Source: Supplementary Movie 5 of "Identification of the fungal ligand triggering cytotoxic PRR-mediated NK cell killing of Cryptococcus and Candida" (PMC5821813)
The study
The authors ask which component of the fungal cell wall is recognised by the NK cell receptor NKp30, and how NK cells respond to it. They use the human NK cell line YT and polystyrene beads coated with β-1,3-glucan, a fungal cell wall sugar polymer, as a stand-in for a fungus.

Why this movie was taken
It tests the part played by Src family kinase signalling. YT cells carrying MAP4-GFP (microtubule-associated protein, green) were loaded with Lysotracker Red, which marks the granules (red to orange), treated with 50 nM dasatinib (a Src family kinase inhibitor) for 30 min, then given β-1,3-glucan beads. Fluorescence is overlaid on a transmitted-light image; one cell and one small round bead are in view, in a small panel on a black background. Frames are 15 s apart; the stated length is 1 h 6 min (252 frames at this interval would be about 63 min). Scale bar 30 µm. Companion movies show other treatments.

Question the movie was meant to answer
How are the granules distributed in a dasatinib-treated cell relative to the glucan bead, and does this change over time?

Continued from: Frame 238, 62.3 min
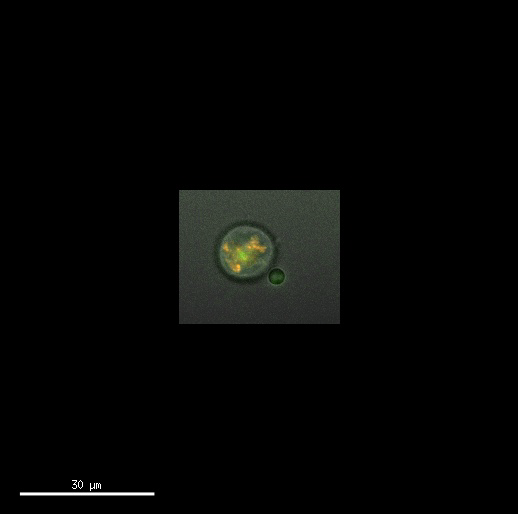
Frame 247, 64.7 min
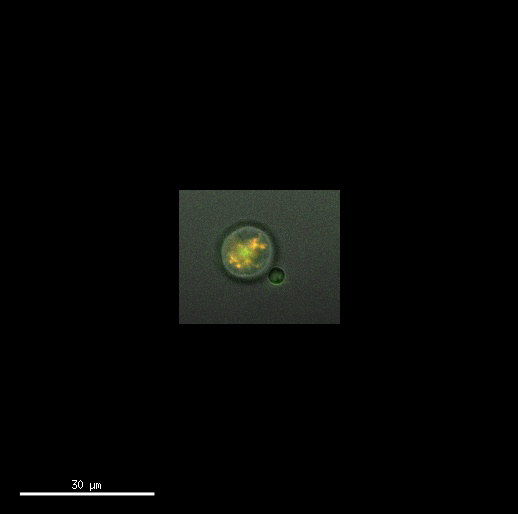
The granules draw in loosely around the MTOC once more, but the gathering does not tighten into a cluster and is not directed at the bead. Lysotracker-bright spots first appear beside the MAP4-GFP focus while clumps persist at the cortex. The far-cortex clump then fades from about 63.9 min, and the clump on one flank comes closer to the MTOC by 64.2 min, only to spread into separate spots by 64.7 min. The mean granule distance from the MTOC falls from nearly 3.0 µm to 2.6 µm, a modest draw. Brief dynein-driven movement countered by outward transport could produce this, as could cell rolling or a focus shift. The side arm changes shape but persists. Faint spots come and go on the bead side, 2–3 µm short of the bead.

The MTOC remains central, still roughly 9 µm from the bead centre, although the distance fluctuates as the bead keeps jiggling. The cell rounds up without spreading around its target. Across the movie, therefore, this dasatinib-treated cell keeps its granules motile but neither converges them stably nor polarises them. That fits a requirement for Src family signalling, although dasatinib also inhibits other kinases and an untreated comparison is needed.

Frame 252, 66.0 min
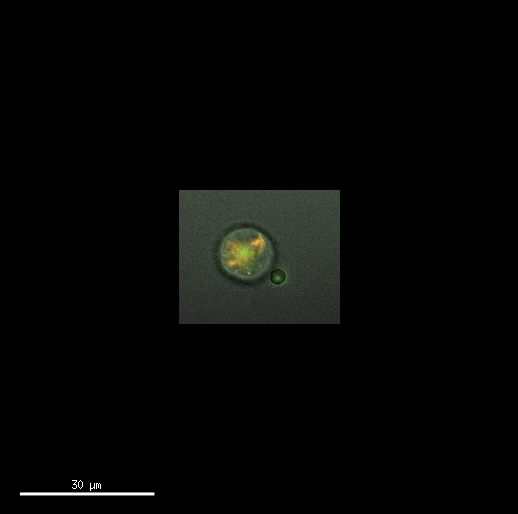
The granules spread outward again in the closing minute or so, and the bead side stays nearly empty. The side arm shifts toward the cortex by 65.7 min, its Lysotracker-bright part now bent along the cortex and set off from the MTOC by clearer cytoplasm. The opposite clump persists, and haze surrounds the MTOC. One compact spot sits just inside the cortex from 65.5 min, still between 4 and 5 µm from the bead, while the faint bead-side spot is lost. Outward transport is probable, though cell rolling could contribute. The MAP4-GFP focus stays central, about 9 µm from the bead centre.

The bead itself moves about 2 µm by 65.5 min and returns by 66.0 min while the cell shifts much less, its largest excursion since it began to jiggle near 59 min. This suggests loose tethering or drift rather than firm adhesion.

The granules thus end more evenly spread than they began: from about 14% of their signal in the bead-facing half at the start to about 43% now. That is loss of the starting asymmetry, not delivery, as expected if Src family signalling is needed. A comparison without inhibitor must show that cause.

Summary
An NK cell normally kills by gathering lytic granules at its MTOC through dynein and bringing the MTOC to the target, steps that Src family kinases help start (PMC9088006). This dasatinib-treated YT cell stayed beside its glucan bead for 66 min without completing that sequence. At 0 min the Lysotracker-loaded granules filled the half away from the contact, only about 14% of their signal lying in the bead-facing half, with the probable nucleus between. They remained motile, scattering by 19.7 min, drawing loosely around the MAP4-GFP focus (most tightly near 52 min) and dispersing again by 58.1 min. The bead-facing share rose slowly and unevenly to about half, which is even spread rather than delivery. The MTOC became more central, yet stayed roughly 8–10 µm from the bead centre except when the bead itself moved. Contact came and went (gaps at 8–9, 11–18, 32–35 and 56.8 min). When the cell pressed closest, at 45–47 min, granules and MTOC were left on the far side. From about 59 min the bead itself jiggled freely. Microtubule transport therefore probably continued without lasting direction toward the target.

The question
The granules lay mostly away from the bead at first and then spread across the cell. Their arrangement kept changing, but they neither converged stably nor polarised toward the glucan. Frames at 0.0, 19.7, 47.1, 52.1, 56.8 and 66.0 min show this; the bead-facing share peaked at about 60% near 57 min, only briefly and as the gap widened. Small bead-side groups (20.5–21.6, 35.2–38.1, 50.5–54.2 min) came within 1.5–2.5 µm of the bead and stayed a minority. In the companion isotype-antibody movie the same measure rises from about 10% to 85% by 30 min and stays there, and with glucan beads and no inhibitor it goes from about 70% to 90% by an hour, so this cell clearly differs. The comparison supports a need for Src family signalling but does not prove it: each movie follows mainly one cell, here in one focal plane, dasatinib inhibits other kinases, and weak contact alone might prevent polarisation. Display gain rises late, so brightness should not be compared over time.

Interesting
1. The cell and bead separate and rejoin repeatedly. At 56.8–57.3 min projections and then a marker-poor bulge push into the gap and reach the bead, so some returns may be active protrusion; a membrane tether is possible but not seen clearly. Src family kinases are needed for NK cell conjugates with Cryptococcus (PMC5225108), so weak grip may be part of the block. A membrane dye and gentle flow, with and without dasatinib, would test it.

2. The granules gather loosely around the MTOC, then disperse, while the MTOC stays away from the bead. Basal dynein pull may be countered by kinesin. Confidence is moderate, because cell rolling and focus shifts could mimic this, and Lysotracker marks all acidic compartments. Three-dimensional tracking of perforin- or granzyme-labelled granules, with dynein or kinesin-1 inhibited, would help.

3. The cell extends protrusions opposite the bead at about 44–48 min just as its front presses against the bead, then reabsorbs them and backs off. Dasatinib may spare cortical contractility while removing its guidance by the contact. Confidence is low: protrusions this large appeared once, and smaller ones formed on several sides. F-actin and membrane imaging, myosin inhibition and bead-free controls would separate blebs from ruffles and test any link to the contact.

